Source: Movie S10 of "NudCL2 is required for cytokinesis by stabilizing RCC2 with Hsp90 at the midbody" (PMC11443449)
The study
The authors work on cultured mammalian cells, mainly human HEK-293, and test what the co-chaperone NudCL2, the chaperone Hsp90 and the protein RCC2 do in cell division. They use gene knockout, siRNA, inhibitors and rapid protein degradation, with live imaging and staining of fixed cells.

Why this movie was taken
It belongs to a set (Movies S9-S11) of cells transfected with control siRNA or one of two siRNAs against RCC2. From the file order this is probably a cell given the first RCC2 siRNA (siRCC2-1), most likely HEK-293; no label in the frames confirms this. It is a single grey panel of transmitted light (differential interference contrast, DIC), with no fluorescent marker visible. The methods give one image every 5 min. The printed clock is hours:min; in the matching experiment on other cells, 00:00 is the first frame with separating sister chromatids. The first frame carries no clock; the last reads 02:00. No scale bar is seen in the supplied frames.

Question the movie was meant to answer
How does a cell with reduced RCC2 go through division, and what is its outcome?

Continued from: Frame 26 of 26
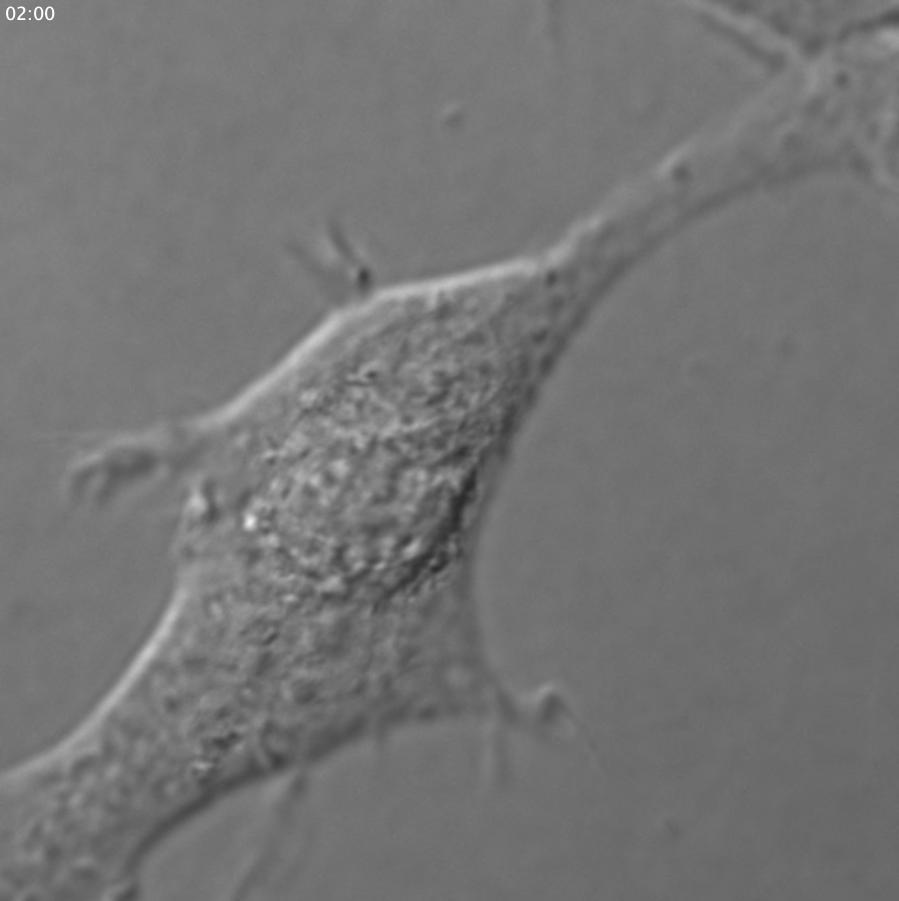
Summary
A dividing animal cell rounds up, builds a RhoA-driven actomyosin ring after chromatid separation, and pinches itself to a midbody bridge that must stay stable until abscission. This cell, probably RCC2-depleted, was rounded before the clock started and slightly oval at 00:00. Its furrow was visible by 00:05, about half a lobe wide at 00:10, about a quarter at 00:15 and narrowest at 00:20, while polar blebs swelled and shrank. By 00:25 two smooth, round daughters lay against the spread neighbour.

The daughters then left mitotic rounding at different rates. The upper one flattened along its retained extension from about 00:35, whereas the lower stayed compact until about 01:20. Active protrusion was strong at 01:10. The rim between them softened from 01:15, the deep notch became shallow by 01:25, and by 01:35 they shared one outer contour as their edges pulled inward. From about 01:40 the joint body protruded again, and it ended at 02:00 flat and anchored at several points, with no outer cleft restored. Late furrow regression is my favoured explanation, but it is unproven.

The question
The movie answers partly. Furrow positioning, ingression and the start of respreading all proceeded (frames 3-7 and 9-16), so if RCC2 was reduced, these steps did not visibly require its full level. The likely fault is late: the deep notch still present at 01:20 (frame 18) was lost by 01:35 (frame 21) and did not return by 02:00, as expected if an uncut bridge reopened to leave a binucleate cell.

The sister films support this. In the probable control cell (Movie S9), ingression ran at a similar pace, but both daughters had begun to spread by about 00:50, moved apart on a thin, stretched bridge and never rejoined. In the probable second-siRNA cell (Movie S11), the furrow also closed by 00:15, the sisters stayed rounded and pressed together, and their outlines merged late, between about 01:30 and 01:50. The same late change with two siRNAs points to a step after ingression.

However, in that second film a sharp line still divided the pair after the outline had become smooth, and here the borders with the neighbour and with another cell also become untraceable. A vanished border in DIC therefore does not prove fusion. The bridge and two nuclei were never resolved, and one cell per condition without a knockdown measurement cannot assign the outcome to RCC2.

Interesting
1. The sisters respread unequally: the upper flattened along its extension while the lower stayed round on the neighbour. Retained adhesion may set the pace, since the lower daughter sat on another cell; but both sisters of the second-siRNA cell also stayed round, so slow respreading could instead go with RCC2 loss. RCC2 restrains Rac1 in fibroblasts (PMC4179493), which would not predict weaker protrusion. I am confident of the difference, not the cause. Isolated cells on micropatterns, with labelled paxillin and myosin II, would test it.

2. The boundary began to fade (01:15-01:25) before the general inward contraction, in which a corner released and the open-side sheet shrank (01:25-01:35). Tension is therefore unlikely to have started the change, though it could have helped reopen a weak bridge or merely pressed the daughters together. The order is clear within five minutes, but a causal link is speculative. Membrane, anillin and histone markers would separate these readings; photoactivated cytoplasmic GFP would show whether cytoplasm mixes, and local laser release would test tension.

3. A compact refractile spot appeared where the last boundary had been and dimmed; another stood at the edge of the mass at 02:00. Either could be a midbody remnant, vesicle or membrane fold; confidence is low, including that they are the same object. Live MKLP1 or CEP55 labelling would identify it.

